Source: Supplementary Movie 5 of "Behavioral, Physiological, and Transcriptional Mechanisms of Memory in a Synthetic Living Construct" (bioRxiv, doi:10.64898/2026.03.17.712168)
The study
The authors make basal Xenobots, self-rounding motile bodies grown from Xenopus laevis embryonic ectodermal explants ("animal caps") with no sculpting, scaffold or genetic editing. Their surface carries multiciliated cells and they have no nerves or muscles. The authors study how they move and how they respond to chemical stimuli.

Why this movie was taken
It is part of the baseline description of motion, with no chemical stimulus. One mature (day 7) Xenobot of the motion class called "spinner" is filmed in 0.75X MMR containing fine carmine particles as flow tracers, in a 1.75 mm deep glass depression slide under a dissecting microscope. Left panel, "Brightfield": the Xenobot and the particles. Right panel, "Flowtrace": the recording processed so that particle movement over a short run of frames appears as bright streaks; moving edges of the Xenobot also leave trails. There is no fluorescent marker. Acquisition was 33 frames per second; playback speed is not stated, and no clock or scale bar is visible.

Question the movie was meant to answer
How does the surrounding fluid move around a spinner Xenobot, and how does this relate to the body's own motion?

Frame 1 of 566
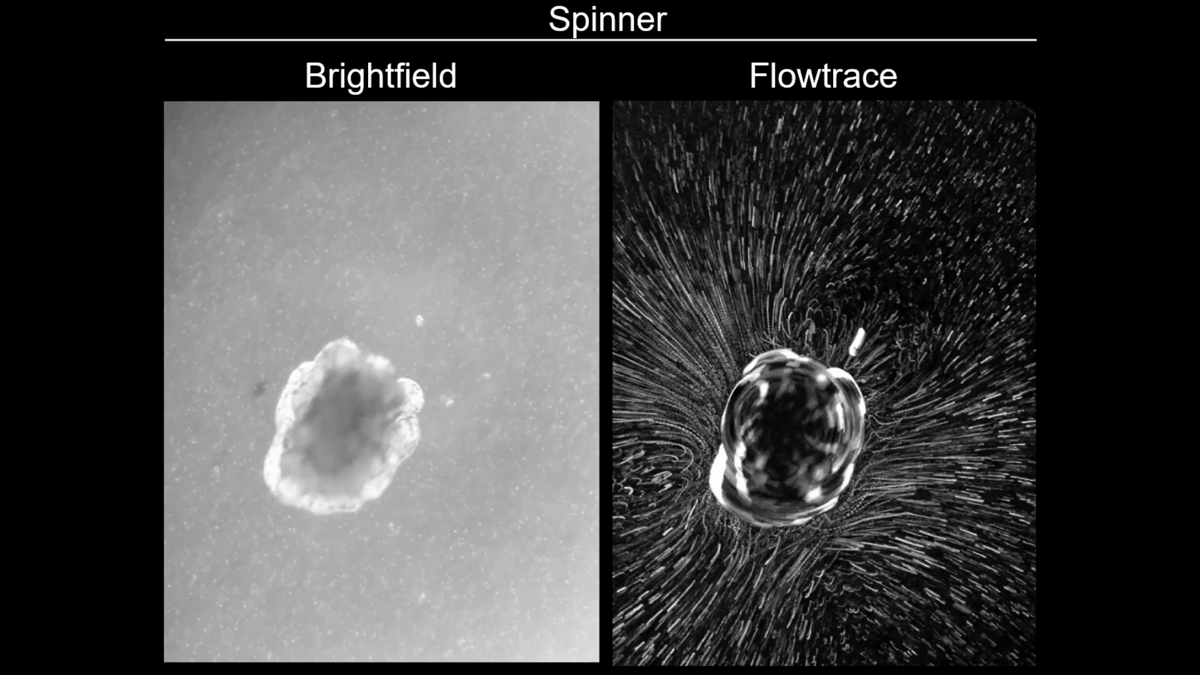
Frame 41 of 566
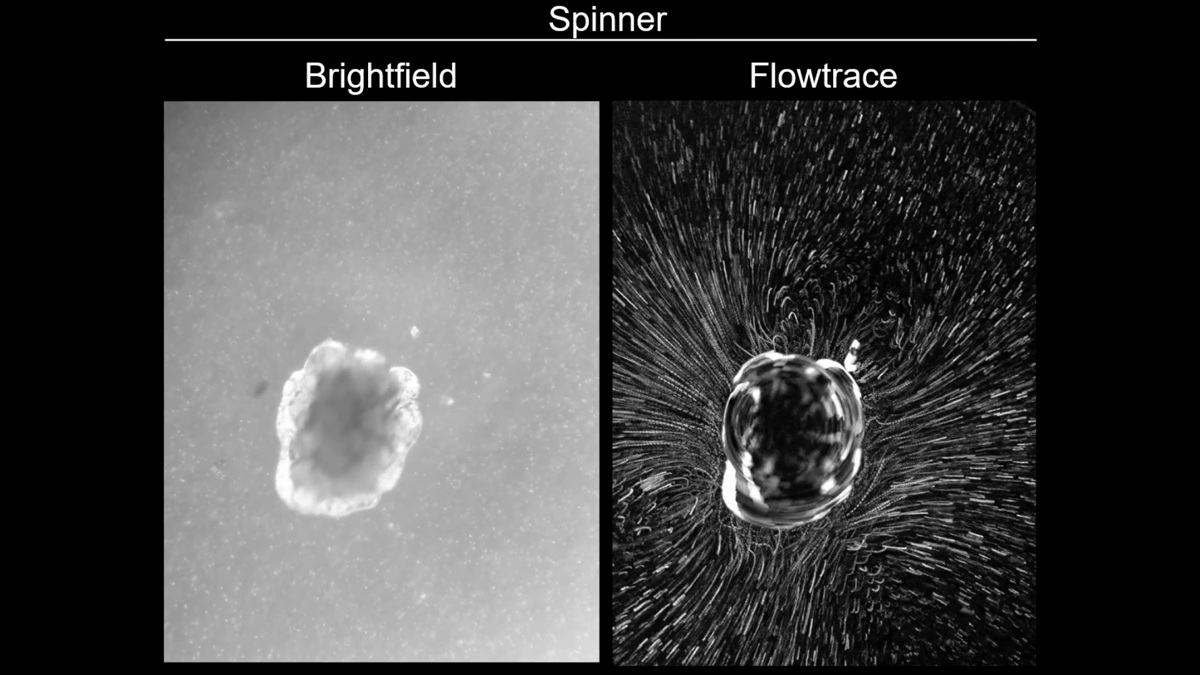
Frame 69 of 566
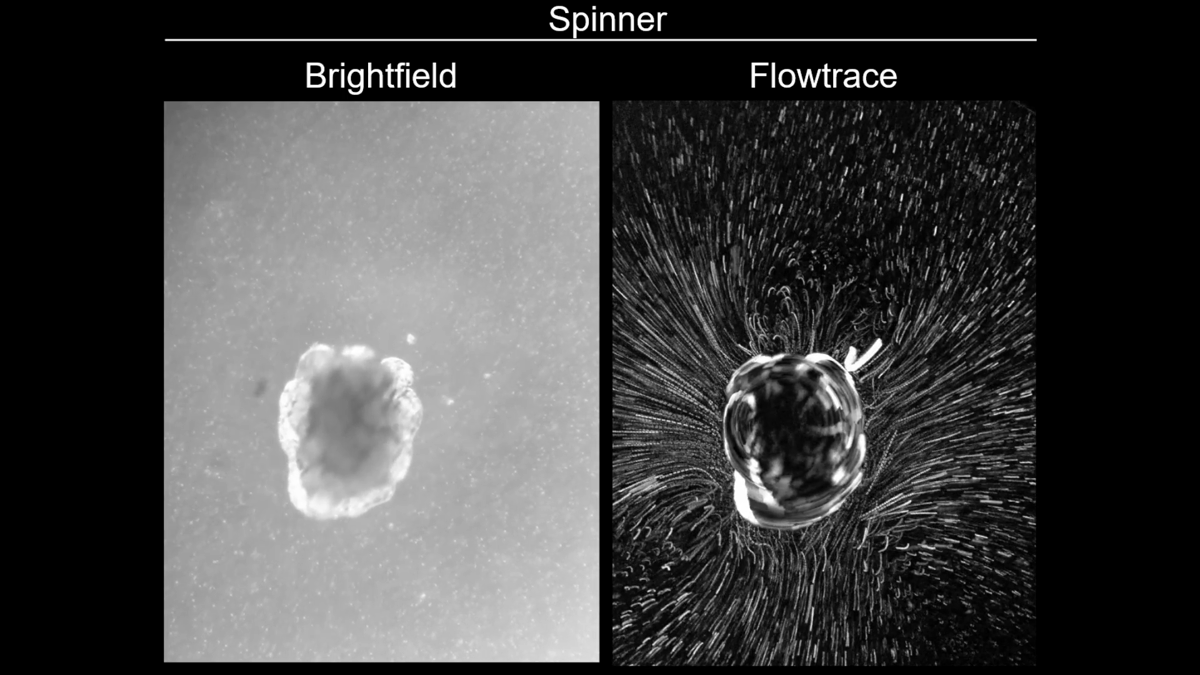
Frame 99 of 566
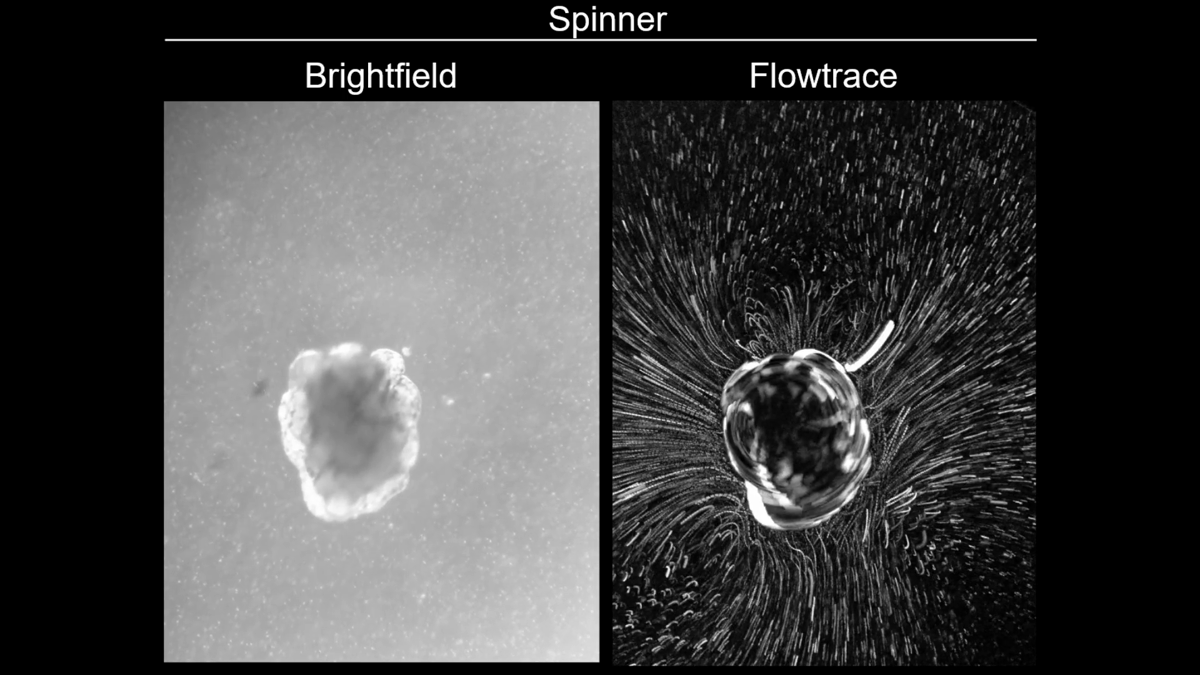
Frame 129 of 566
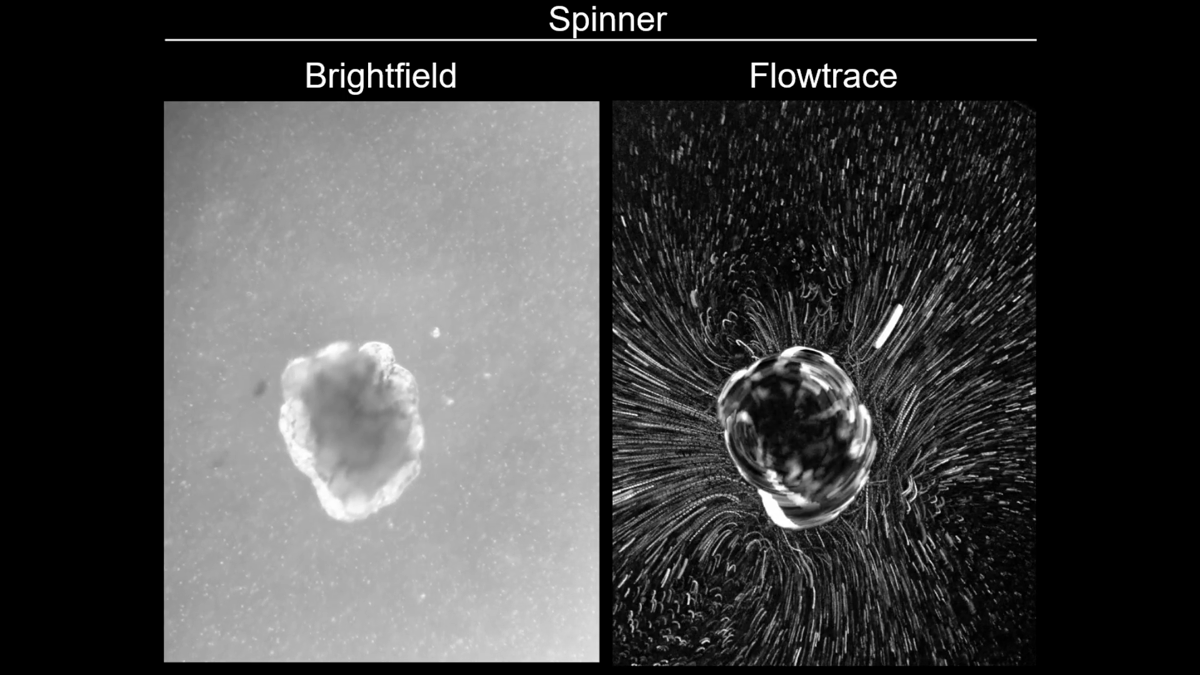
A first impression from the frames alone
Captured particles seem always to be handed over in one rotational sense, clockwise, against the spin. Frames: the clump comes in along the narrow stream (1-99) and leaves on the flank clockwise of it. The hairpin track below the blunt corner (about 162-242) passes from the broad inflow to the flank clockwise of it. The second particle (trace from about 323) emerges on that same flank beside the same corner, although its way in was not seen. This makes two followed handovers and one compatible exit, all opposite to the anticlockwise spin. Close to the lobe the clump also slipped clockwise while the tissue turned the other way. Inference: cilia may drive a thin backward layer along the surface, which would balance viscous drag on the spinning tissue and act as a directional transfer route. The plainer alternative is that anticlockwise spin brings the clockwise-side flank over any slow particle. There are few events, so the bias is only suggestive.

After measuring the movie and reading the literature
One-way particle hand-over is mostly spin
In this one spinning ciliated tissue ball, every tracked particle that came in and left again (59 of 59) shifted clockwise relative to the tissue, but mainly because the ball turned anticlockwise beneath slow particles; in the surrounding dish the paths went both ways (36 to 23).

The test that would settle this, a tethered body with beating cilia, cannot be run from these movies, and one computed test in a second body gave only a partial bias. The claim below is limited to this spinner.

The Xenobot turns anticlockwise while cilia draw fluid in along two sectors and expel it from two flanks. The first reader saw particles leave clockwise of where they arrived and asked whether cilia drive a backward surface layer that hands them on in one direction.

I measured the spin (211 deg), tracked the carmine particles and compared frames of reference. In the body frame the bias is complete: 59 of 59 approach-then-leave tracks within 80 px go clockwise, and 22 of 22 within 40 px. In the lab the counts are 36 to 23 and 16 to 6. Hairpins beside the broad inflow turn clockwise; those beside the narrow stream mostly turn anticlockwise.

Rotation supplies a median 97% of the body-frame angle, and 78% within 40 px. The clump came in at 54.8 deg and was at 53.2 deg by frame 300, while the body had turned 109 deg. Its slip beside the lobe was 5.9 deg, against 10.4 deg of tissue rotation. Virtual tracers in the measured field go 476:0 clockwise with true spin, 170:151 with rotation removed and 1:519 with spin reversed.

The rotator of Movie 7 spins clockwise, and 23 of 25 of its tracks lean anticlockwise. Its virtual tracers lean the same way only weakly, 125 to 84, against 184 to 217 without rotation. Spin therefore shifts the bias in both bodies but does not fully set it in the second.

The layer idea is half right. There is no ring-wide clockwise layer in the lab: mean azimuthal flow at 8-14 px is -0.004 px/frame, with an interval spanning zero. At the weak-flank edge 114 of 155 tracks move anticlockwise relative to tissue; at the strong-flank edge 75 of 75 go the other way. On average the fluid slips back by about the surface speed, as a torque-free swimmer predicts (Volvox model, PMC5070036). That cause is inferred: depth, floor drag and the first 8 px are untested.

Flowtrace runs roughly 57-60 frames ahead of brightfield: the second particle's trace appears near 323, but the particle is first visible at about 380. It supplies no observed handover.

The paper reports the two asymmetric flanks and the spin; I found no handover count there. This is mainly an ordinary reference-frame effect; the small net swirl deserves a proper test.

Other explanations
1. A thin backward ciliary layer all round the body is the cause of the bias (about 5%). For: fluid lags the tissue by about its full surface speed at 8-22 px. Against: ring-mean lab flow is about zero, the weak-flank edge moves anticlockwise relative to tissue in 114 of 155 tracks, and near-parity returns when rotation is removed (170:151). The layer within 8 px is effectively untested.
2. Local ciliary steering at the strong flank adds to its hairpins (about 85% as a local contributor). For: 15/0 lab-clockwise at 180-240 deg within 40 px, 69/75 edge tracks lab-clockwise. Against it as a general rule: 1/6 beside the narrow stream.
3. Torque balance: cilia push fluid back relative to tissue so that net swirl cancels (about 60%; mechanism untested). For: swirl at 8-14 px is about 0, against about 0.41 px/frame for a passively turned sphere in open fluid. Against: tracer depth is unknown, the slide floor damps swirl, no passively turned control exists, and the 4-8 px ring gives +0.28 px/frame. In the rotator, swirl is 0.04-0.18 px per 2 frames against the spin at 8-80 px (solid-body about -0.45 to -0.84), so it is not exactly zero.
4. Tracking artefact (under 3%): the same code gives both signs in different movies and sectors.

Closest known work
PMC5070036 (opened at passages), Squirmers with swirl: a model for Volvox swimming. Same: a freely swimming rotating body has zero total torque, and its rotation is set by azimuthal surface motion. Differs: axisymmetric alga and theory, without inflow/outflow sectors or particle handover. Left as new: the counts and the near-edge swirl profile for one Xenobot. PMC3751302, How the pilidium larva feeds (not opened; abstract only): ciliary currents carry prey past a band. PMC12015265, basal Xenobot transcriptomics (not opened): same construct, other question. Six searches at most; no returned title or abstract described the handover.

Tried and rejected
Segmentations that missed the dark core or failed (a check for the rotator) were replaced, and the rotator numbers in a check discarded. The automatic clump tracker jumped to the lobe at frame 103; positions from frame 88 on are hand-read anchors, then a restart at 116. Correlating Flowtrace with brightfield did not fix the panel lead. A clean mirror in rotator virtual tracers was expected and not found: 125:84, not near-total. A ring-wide lab-frame backward layer was sought and not found.

